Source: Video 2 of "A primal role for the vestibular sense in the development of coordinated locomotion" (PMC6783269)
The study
The authors measure spontaneous swimming of larval zebrafish (Danio rerio) in the vertical plane across early development. Larvae swim in discrete bouts, about one per second. The authors ask how the body and the pectoral fins are used when larvae change depth, and test fin amputation, a vestibular mutant and cerebellar lesions in other experiments.

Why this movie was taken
It is a close-up, higher-resolution example of one freely swimming larva, 2 weeks post-fertilization, viewed down the long axis of its body, so that the paired pectoral fins can be seen. No fin surgery or other treatment is mentioned; the genotype is not stated for this clip (probably wild type). Single greyscale panel, no fluorescent marker; infrared (940 nm) transmitted light plus reflected light, in a small glass tank (24 × 5 × 5 mm). The methods give 60 Hz capture with 7 ms exposure for the supplemental videos; whether this file keeps every captured frame or plays in real time is not stated. No clock or scale bar is visible in the first and last frames.

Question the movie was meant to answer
What do the pectoral fins and the body do during and between spontaneous swim bouts, and how does the larva's position change?

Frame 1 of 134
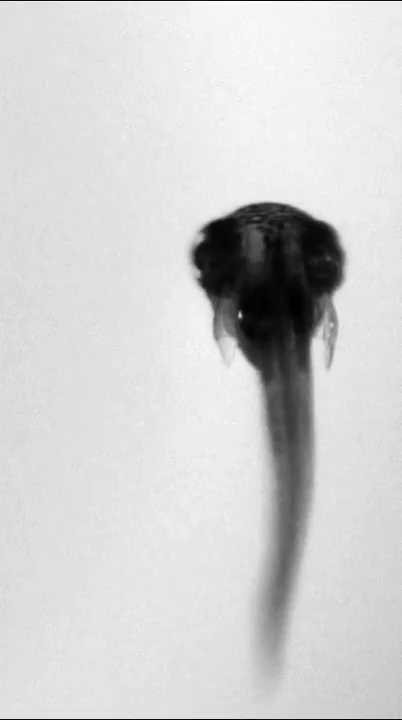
A two-week-old zebrafish larva swims in short bouts separated by passive pauses. In a bout, spinal circuits drive the axial muscles on the left and right sides alternately, so the tail pushes the body along its heading. The pectoral fins are thin, muscle-driven blades that swing out from the shoulders and fold back. To change depth, a larva can pitch its body so that thrust points up or down, and the fins may add lift. Other work indicates that the utricle's gravity signals and the cerebellum help regulate posture and movement, while the swim bladder adjusts buoyancy. This clip asks how fins and trunk act together during and between bouts, and where the larva goes as a result.

Here the larva holds both pectoral fins folded back beside the trunk, their translucent blades trailing behind the heavily pigmented eyes. The trunk runs nearly straight and the tail bends gently to one side, with no strong swimming wave. This posture fits a pause or glide between bouts, though one frame cannot exclude the start or end of a bout. The tail softens progressively toward its tip, probably because it lies outside the focal plane, so its blur is not evidence of beating.

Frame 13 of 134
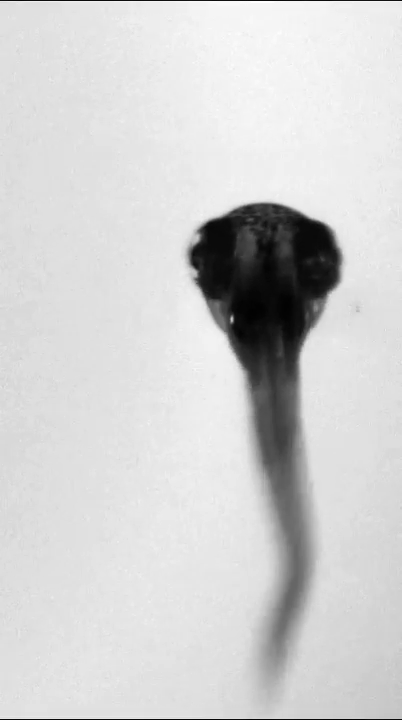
The larva ends its pause and begins a swim bout that its pectoral fins lead. Through frame 9 it keeps its fins folded and sinks at a slowly increasing rate while the tail slowly straightens, probably because it is slightly denser than water. The tail's visible end stays at almost the same level as the head descends, which suggests a slow nose-down rotation. In frame 10 both blades begin to open with their tips raised, and the head still sinks.

By frame 11 both fins have swung out almost perpendicular to the trunk, suggesting near-simultaneous drive to the left and right abductor muscles, and sinking has reversed. By frame 12 both have swept down below the eyes, as expected from matched adductor drive. The head makes its largest gain in that step while the tail is still nearly straight, so fin lift is a better explanation than tail thrust, although a tail stroke between frames is not excluded. By frame 13 the tail carries a clear S-shaped bend, as expected when alternating axial contractions pass tailward, and the head has regained its starting level. One fin leaves only a faint film beside the body, so the pair is probably extended again but blurred or broadside to the view.

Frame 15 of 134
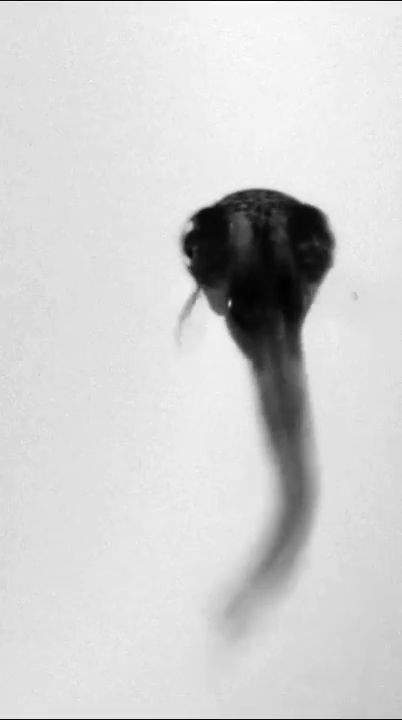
The larva is now in full propulsion, with its axial muscles contracting on alternate sides and its pectoral fins beating out of phase. The caudal half bends strongly to one side in frame 14 and to the other by frame 15, while the head climbs in both steps. The climb supports net upward thrust from fins and tail together; any travel along the line of sight is largely hidden.

In frame 14 one fin stands perpendicular to the trunk while the other, on the side the tail bends toward, slants backward. By frame 15 the first fin has swung back as the tail crosses to its side; its partner leaves only a faint film beside the body. This fits the alternation known from slow-swimming larvae, in which each fin opens as the tail bends away from it and closes as the tail bends toward it (PMC3281131), probably through linked hindbrain and spinal circuits. The symmetric opening in frame 11 and downstroke in frame 12 thus gave way to unequal strokes. With one tail reversal per frame, beat frequency and exact phase remain uncertain.

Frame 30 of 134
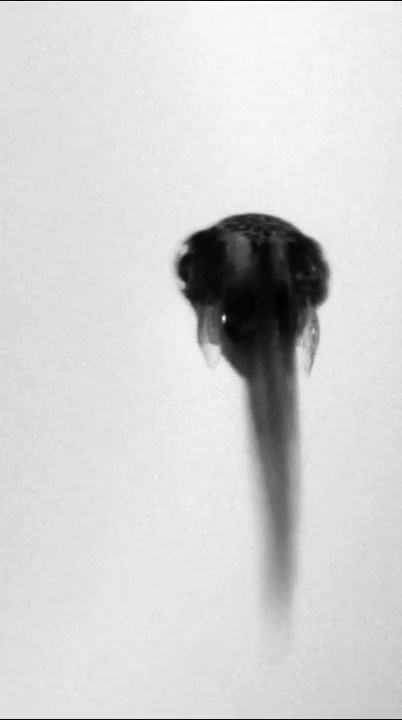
The larva ends its bout and returns to a passive pause, and within a few frames it begins losing the height it gained. By frame 17 the tail has straightened from its strong bend and the head has risen slightly farther, while the fins are closing, one still angled outward. By frame 20 both blades lie back beside the trunk and they stay there, so rhythmic drive to axial and fin muscles has probably ceased on both sides.

The head barely moves between frames 17 and 20, then sinks at an increasing rate through frame 30, ending below its frame 15 level. This fits water drag stopping the short coast before gravity takes over, since no fin or tail stroke is visible that could push the larva down. It strengthens the sinking explanation, although a slow water current could contribute.

The head descends more than the belly, and the visible tail end hardly moves, so the body's outline shortens by about 8% from frame 20 to frame 30 while head width stays the same. A larva moving away from the camera would shrink in width too, so a slow nose-down rotation is the likelier reading.

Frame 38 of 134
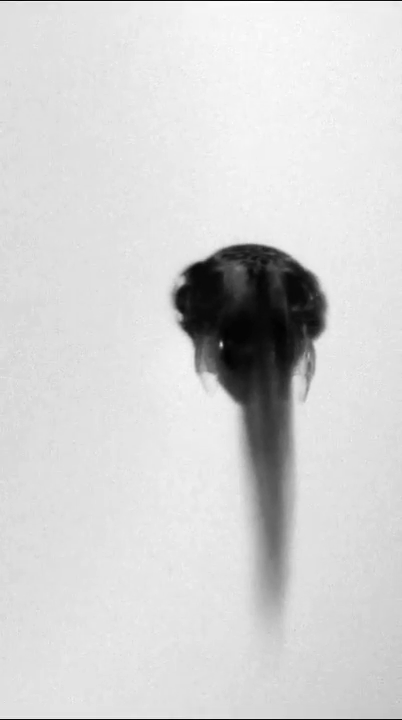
The larva stays in its passive pause and sinks at a nearly constant rate. The head loses about the same height in every frame from 30 to 38, while both fins remain folded and the tail shows no beat. The earlier acceleration has almost levelled off, as expected once water drag balances the small excess of weight over buoyancy. With no visible correction, the lost height probably has to be recovered by the next bout.

The tail's visible end descends far less than the head, and the belly also falls a little less, so the body keeps looking shorter. This continues the slow nose-down rotation suspected since frame 20. Other work explains such rotation by a centre of mass that lies ahead of the centre of buoyancy (PMC13678715). The blurred tail tip alone would be weak evidence, but the in-focus head and belly change in the same sense. Because the view is down the long axis, rise and sinking are clear while travel along the line of sight is hidden.

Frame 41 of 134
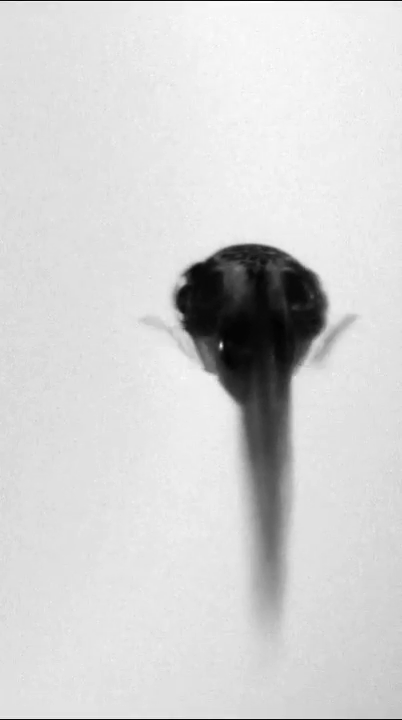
The larva ends its passive pause and starts a second bout, again opening both pectoral fins before the tail shows an obvious beat. Through frame 40 it keeps sinking at the same steady rate with its fins folded. By frame 41 both blades have swung out with their tips raised beside the eyes, so left and right abductor muscles were probably driven almost together, as in frame 11.

In that single step the head recovers the height lost over the previous two, while the tail stays nearly straight. This repeat strengthens the idea that fins contribute to lift at bout onset, but blades moving upward could also push the body down, so the lift may depend on their angle or later stroke. A brief tail movement between frames could also contribute. The head rises slightly more than the belly, hinting at nose-up rotation, possibly a correction of the suspected nose-down drift, though the difference is small.

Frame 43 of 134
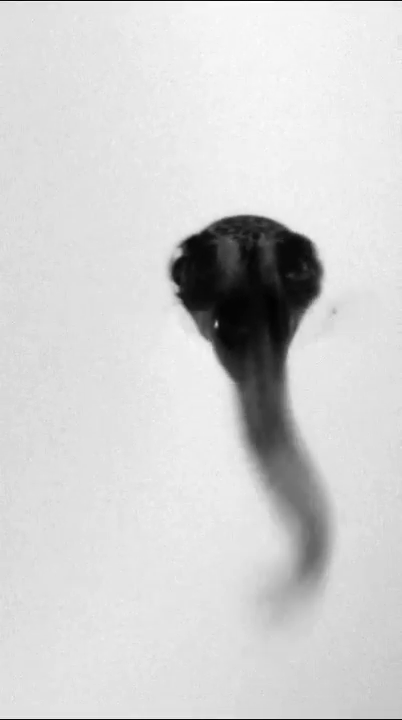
The larva moves from the fin-led start into combined fin and trunk propulsion, and it climbs in both steps. By frame 42 both raised blades have swept down to hang below the eyes, a nearly synchronous stroke like that in frame 12, which probably used left and right adductor muscles. Such a stroke could push water down and lift the body. Here, unlike in frame 12, the S-bend appears in the same frame, so the tail could share the effect.

By frame 43 the bend has travelled tailward and grown, as expected when axial contractions pass down the trunk. The head and eyes rise more than the belly, strengthening the case for nose-up rotation, which would aim tail thrust upward. Perspective or trunk bending could mimic part of this.

In frame 43 one fin remains as a faint blade held away from the body, and its partner is unclear, so alternation cannot be judged.

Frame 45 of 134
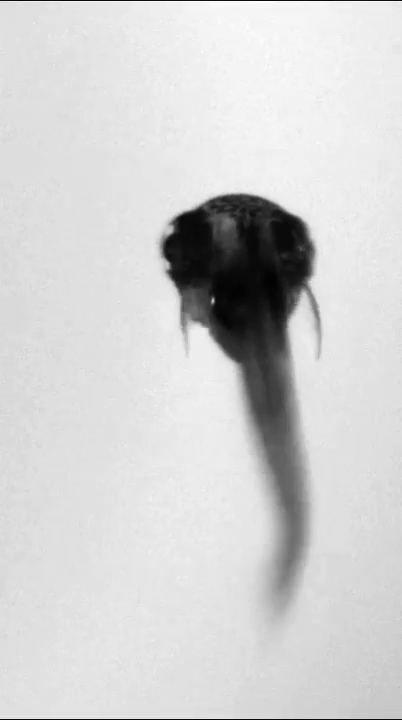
The larva keeps climbing, but the bout is now weakening, and this time the two pectoral fins move together. In frame 44 both blades slant outward and down, faint and nearly mirror-symmetric. By frame 45 both hang sharply below the eyes. This suggests matched left and right adductor drive, so the clear fin alternation of frame 14 is not a fixed feature of every bout; a brief alternation between frames could still be missed.

The tail tip flips sides in each step, showing that left and right axial muscles still take turns, but by frame 45 its bend is much shallower. The head rises less in the second step than in the first, as expected if thrust is fading, although the downward fin sweep could still be adding lift. Head and belly now rise by similar amounts, so the suspected nose-up rotation has probably slowed or stopped and the whole body is being carried upward.

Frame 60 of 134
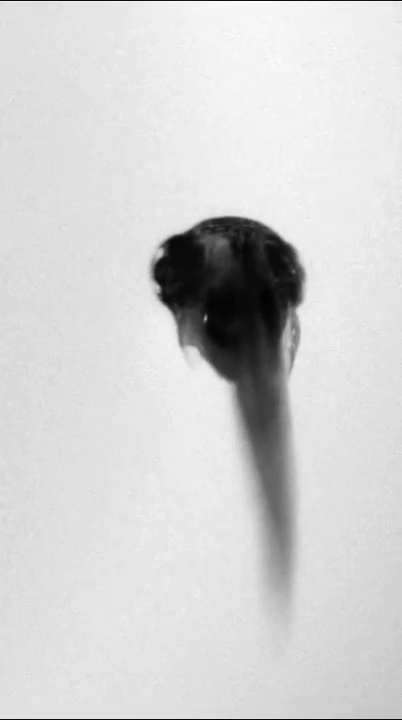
The larva ends its second bout and settles into another passive pause, coasting briefly before it sinks again. By frame 47 it has risen slightly farther while its tail bend relaxes; by frame 50 the tail is nearly straight and the climb has stopped. No later beat is visible, so rhythmic axial drive has probably ceased. The head then slips down, slowly at first and still gaining speed slightly at frame 60, ending below its frame 45 level. This repeats the first pause, strengthening the case that drag ends the coast and slight excess weight then takes over.

Both pectoral fins fold in more gradually than the tail straightens. Their hanging blades draw toward the trunk through frames 47 to 53, then stay there. This slow, matched closure probably reflects weak muscle tone or passive recoil rather than another power stroke; the larva sinks without visible fin support.

From frame 53 the head falls more than the belly while the visible tail end barely descends, so nose-down rotation probably repeats. The straightened trunk now trails more obliquely to one side of the head than before the bout, and stays so. The bout therefore probably also turned the larva slightly in yaw or roll.

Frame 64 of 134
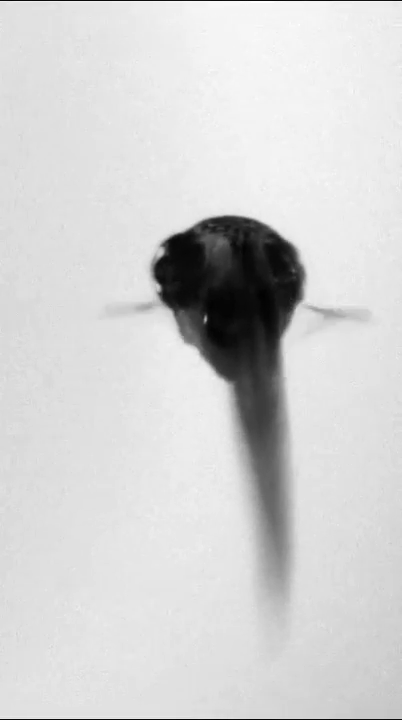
The larva ends its passive pause and starts a third bout, again with the pectoral fins leading. It sinks steadily with folded fins through frame 62. In frame 63 both blades are swinging outward, but the head drops by about the same amount as before. Early opening therefore gives no clear lift or downward push.

By frame 64 the fins stand almost perpendicular to the trunk and the head has jumped back to its frame 60 level, while the tail shows no beat. This strengthens the case that near-simultaneous drive to the left and right fin muscles contributes to lift before obvious axial swimming. Each blade appears mostly as a thin line, probably held roughly horizontal. A fixed wing would need forward motion to give lift. In the study's side-view clip, a nose-up larva sinks almost straight down and first moves up and backward when a bout starts, so an active fin stroke is the likelier source. A small tail stroke between frames remains possible.

The head rises slightly more than the belly, again hinting at nose-up rotation. This bout begins after a shorter interval than the previous one, so bout timing is not strictly fixed.

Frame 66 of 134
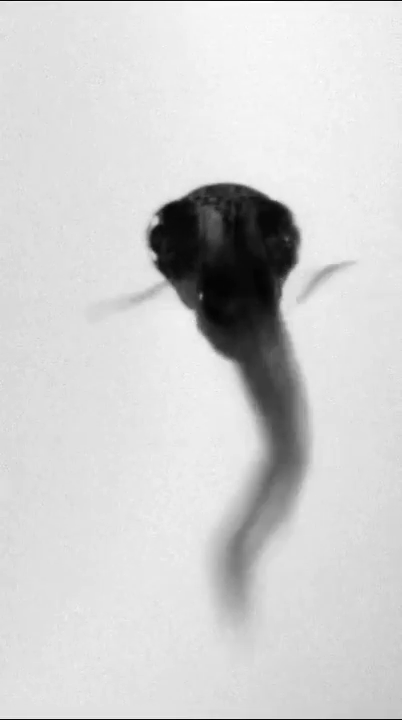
The larva passes from a fin-led start into combined fin and tail swimming, and it rises in both steps. In frame 65 the two blades are angled in mirror image, tips raised beside the eyes, while the tail is still almost straight. The head nevertheless climbs again, a second clear case, after frames 11 and 12, for fin lift before axial thrust, although a brief unrecorded tail stroke remains possible. The head rises more than the belly and the visible tail end does not rise with it, as expected if the larva is rotating nose-up, which would aim the coming tail thrust upward.

By frame 66 a strong S-bend shows that left and right axial muscles are now active in sequence. At the same moment the fins lose their symmetry: one slants outward and down while the other curves outward and up. As in frame 14, unequal fin strokes accompany strong tail bending, probably through shared hindbrain and spinal timing, though a single frame cannot establish alternation.

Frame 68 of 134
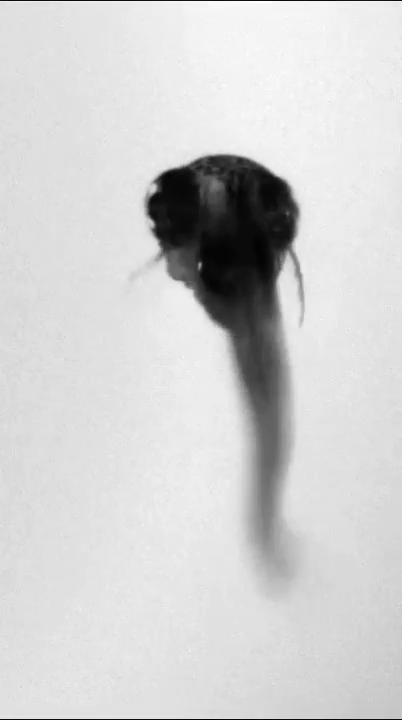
The larva completes a strong left-right tail beat and then lets the bout fade, with its pectoral fins exchanging roles as the tail crosses over. In frame 66 the caudal tail lies to one side and the fin on that side slants down while its partner is raised. By frame 67 the tail has swung to the other side, and the fin there now hangs outward as a broad, faint blade while the opposite one is a thin, more raised edge. The same relation appeared in frame 14, strengthening the case that fin alternation is coupled to axial beating, probably through linked hindbrain and spinal circuits.

By frame 68 the tail is nearly straight apart from a blurred hook at its tip, and both fins point downward, one already close to the trunk. The larva still climbs, but less than in the previous step, as expected when axial thrust wanes and drag takes over. Head and belly rise by similar amounts, so the suspected nose-up rotation has probably stopped.

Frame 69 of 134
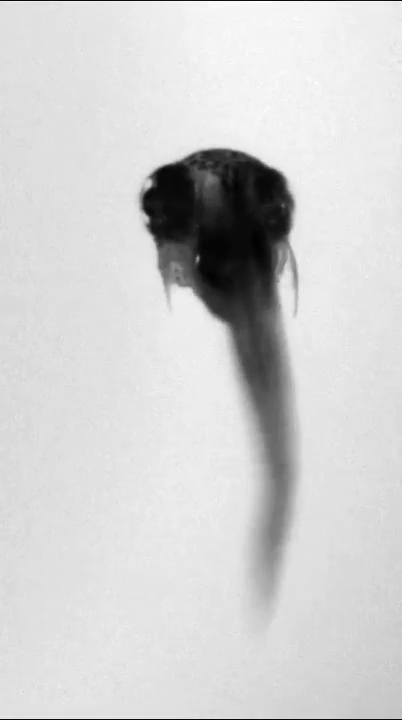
The larva is closing its fins and running out its third bout, but it still rises a little. The pectoral fin that slanted outward in frame 68 has swept down and now hangs beside the trunk. Its partner was already lowered and barely moves, so the two blades are nearly matched again. The late fin thus catches up within one frame, consistent with a last adductor stroke or passive folding as fin drive fades; these cannot be told apart here.

The blurred hook at the tail tip has gone, and the caudal tail now curves gently the opposite way. This suggests one more weak alternation of the axial muscles, or elastic recoil after the final beat. Head and belly rise by similar amounts, so momentum, residual tail thrust or the fin's downward sweep could carry the body up. The visible tail end drops as the head rises, which could mean renewed nose-up rotation, but tail unbending and its blur make that uncertain.

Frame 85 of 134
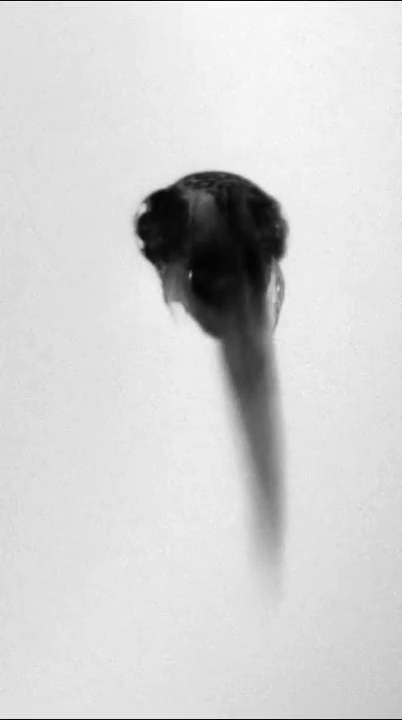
The larva has ended its third bout and returned to a passive pause, repeating the cycle of brief coast, fin closure and sinking. It climbs slightly through about frame 72, peaks by frame 74, then sinks faster until the rate steadies near the end. By frame 85 the head is well below its frame 69 level. The tail relaxes to nearly straight with no visible beat, so axial drive has probably ceased, and drag and slight excess weight again explain the motion.

Both pectoral fins draw gradually against the trunk, mostly by frame 80, consistent with passive recoil or low muscle tone as after bout two.

The body now gives better evidence of nose-down rotation. From about frame 77 the head falls somewhat more than the belly, while the visible tail end hardly descends, so the larva looks shorter although its tail is straighter. This could reverse the nose-up turn suspected in the bout; blur at the tail tip still limits certainty.

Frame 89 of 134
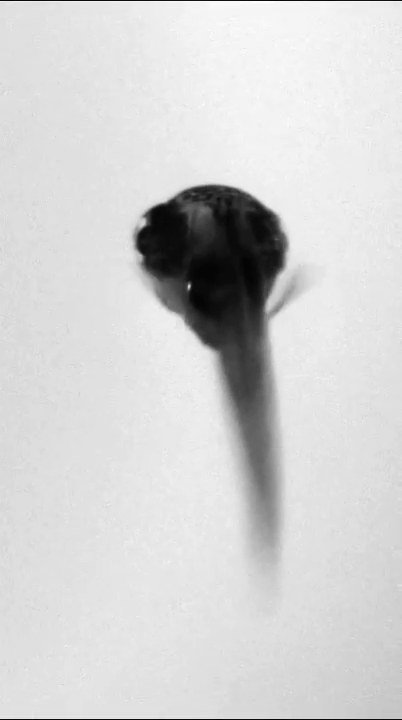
The larva ends its passive pause and begins a fourth bout, again moving its pectoral fins before the tail beats. Through frame 88 it sinks at a nearly steady rate with both fins folded, so weight and drag still appear close to balanced. By frame 89 one blade has swung outward with its tip raised toward the eye, probably driven by its abductor muscles. Its partner has also left the folded position: its hanging edge is gone and a faint film now lies below the eye. Both fins were therefore probably recruited, but unequally, slightly out of step or at different angles to the view.

The head drops in this step by about as much as before, and the tail stays nearly straight. As in frame 63, fin opening alone brings no visible lift, so any fin lift probably comes later, from the stroke or the spread-blade posture. The head still falls more than the belly, and the visible tail end does not descend, so the suspected nose-down rotation continues until the fins move.

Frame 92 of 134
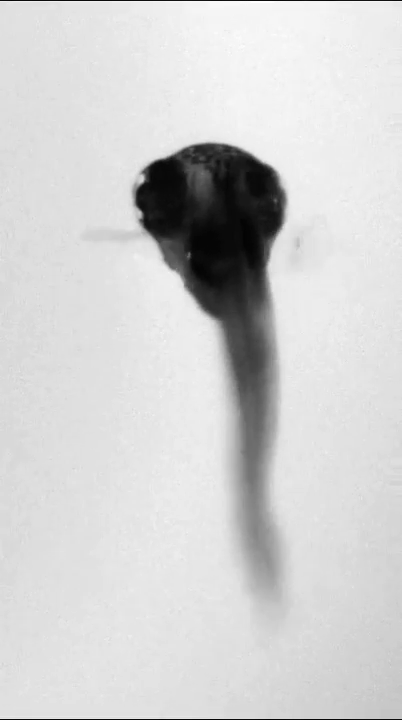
The larva starts its fourth bout on its fins and climbs before its tail visibly beats, then adds axial swimming. By frame 90 both blades stand almost perpendicular to the trunk, so the unequal opening has evened out and sinking has reversed. By frame 91 both hang beside the trunk, as expected from near-synchronous adductor drive, and the head makes its largest gain of the interval while the tail remains nearly straight. This repeats frames 11 and 12, where the largest gain also came with the fin downstroke before any visible tail bend. It strengthens the case for fin lift, unlike frame 42, where downstroke and S-bend coincided. A tail stroke between frames remains possible.

By frame 92 a clear S-bend marks alternating axial contraction, and both fins are out again, so the pair has probably begun a second stroke. One is a thin edge and the other a faint blade, suggesting different angles. The head rises more than the belly while the visible tail end descends, as nose-up rotation would produce, although tail bending may contribute.

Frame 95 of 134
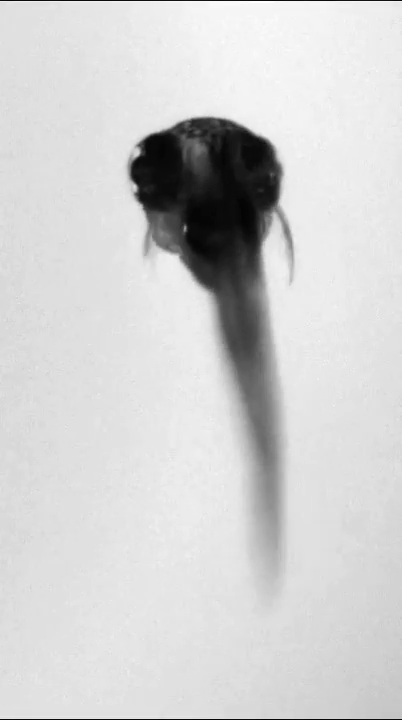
The larva passes through the power phase of its fourth bout and is already winding down: it climbs in every step, but each gain is smaller than the last. Left and right axial muscles clearly take turns, with the caudal tail bent strongly to one side in frame 93, a weaker hook to the other side in frame 94, and an almost straight tail by frame 95. Shrinking rise alongside a fading bend fits waning axial thrust and growing drag.

The pectoral fins become unequal during the strong bend. In frame 93 the fin on the side of the tail tip hangs down while its partner is still out as a faint film, the same pairing as in frames 14 and 66, which strengthens the case for fin-tail coupling. In frame 94 the partner slants down as the tail crosses to its side, but the first fin is not resolved, so full alternation is unproven. By frame 95 both hang below the eyes, one closer to the trunk, so they are probably closing. Head and belly rise about equally, so nose-up rotation has probably stopped.

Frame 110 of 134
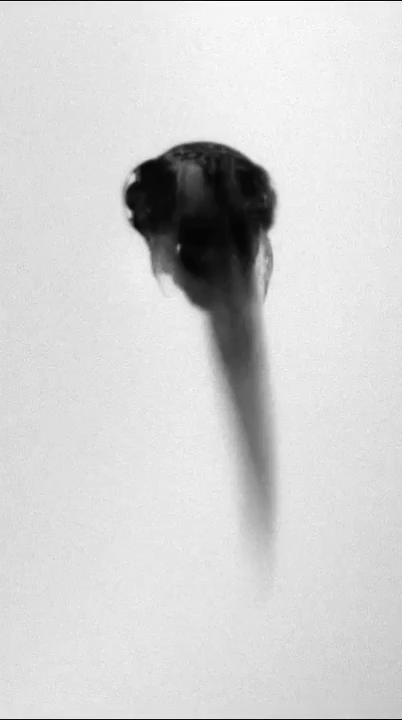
The larva ends its fourth bout and goes back to a passive pause, with the same brief coast, fin closure and sinking as after the earlier bouts. It rises slightly to frame 97, is almost level by frame 100, then sinks with increasing speed through frame 110. The caudal tail makes one last gentle curve in frame 97, then relaxes without a visible reversal. Axial drive has therefore probably ceased, leaving drag to stop the climb and slight excess weight to pull the larva down.

Both pectoral fins draw in slowly, mostly by frame 103. One hanging blade changes from a thin edge to a broader leaf lying along the trunk, so the fin probably twists as it folds back, by passive recoil or low muscle tone.

The head falls somewhat more than the belly, while the visible tail end finishes slightly higher than at frame 95. This repeats the pattern after bout three and strengthens the case for nose-down rotation between bouts, although tail unbending and blur may contribute.

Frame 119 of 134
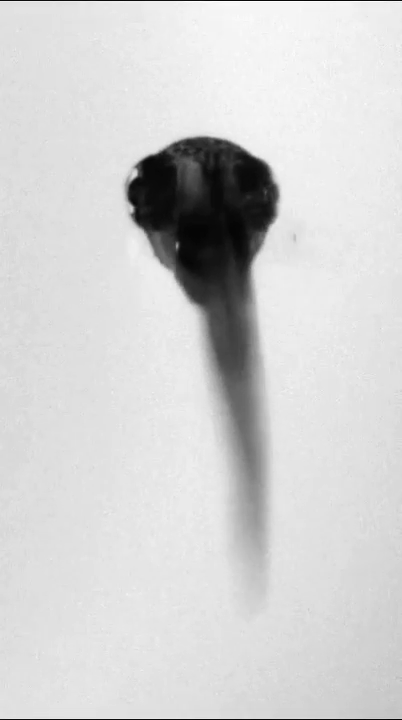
The larva finishes another passive sink and starts a fifth bout, again lifting off on its pectoral fins before any visible tail beat. Through frame 115 it sinks steadily with folded fins. In frame 116 one blade swings outward with its tip raised while its partner has only left its hanging position, and the head still sinks; by frame 117 both stand nearly perpendicular to the trunk and sinking has reversed. Left and right abductor muscles are therefore recruited almost together, with a slight lag or difference in angle, as in bout four.

In frame 118 both blades slant outward and down, as expected from adductor drive, and the head makes its largest gain. By frame 119 it is above its frame 110 level but rising only half as fast, and the blades are faint traces, probably extended again and blurred or broadside. The tail remains nearly straight throughout, which again favours fin lift, although a brief unseen tail stroke remains possible.

The visible tail end drops by frame 119 as the head rises, lengthening the body's outline. With no S-bend to explain it, this strengthens the case for nose-up rotation before axial propulsion, though blur at the tail tip still limits certainty.

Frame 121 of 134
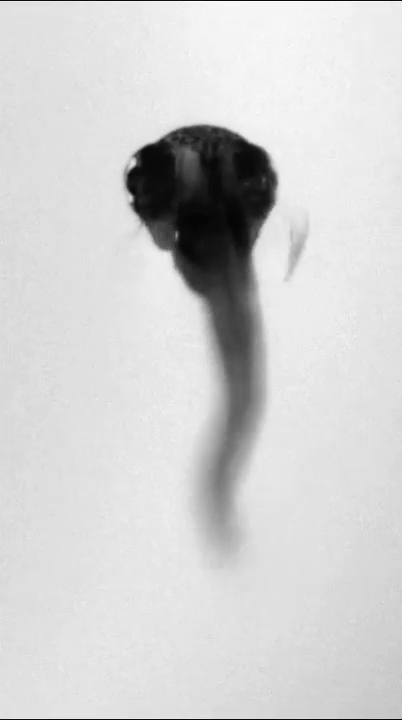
The larva adds axial swimming to its fin-led start and keeps climbing. By frame 120 a clear S-bend has appeared, with the caudal tail bowed to one side, and by frame 121 it bows to the other, so left and right axial muscles are taking turns. The head gains about the same height in both steps, but only about half as much as in the fin-led steps to frames 117 and 118. In this bout the fastest rise therefore came before visible tail beating.

The pectoral fins are out but unequal. In frame 120 the fin on the side of the tail bend slants outward and down, while its partner is not resolved. In frame 121, as the tail crosses over, the fin on its new side shows a short edge slanting outward and down from below the eye. The opposite fin stands away from the body as a steep blade. This is nearly the mirror image of frame 67, so it supports fin strokes tied to the tail beat, although coarse sampling and the faint blades leave exact phase uncertain.

The head rises more than the belly at first, then about equally, suggesting that nose-up rotation is ending. The tail end's later rise may partly reflect bending.

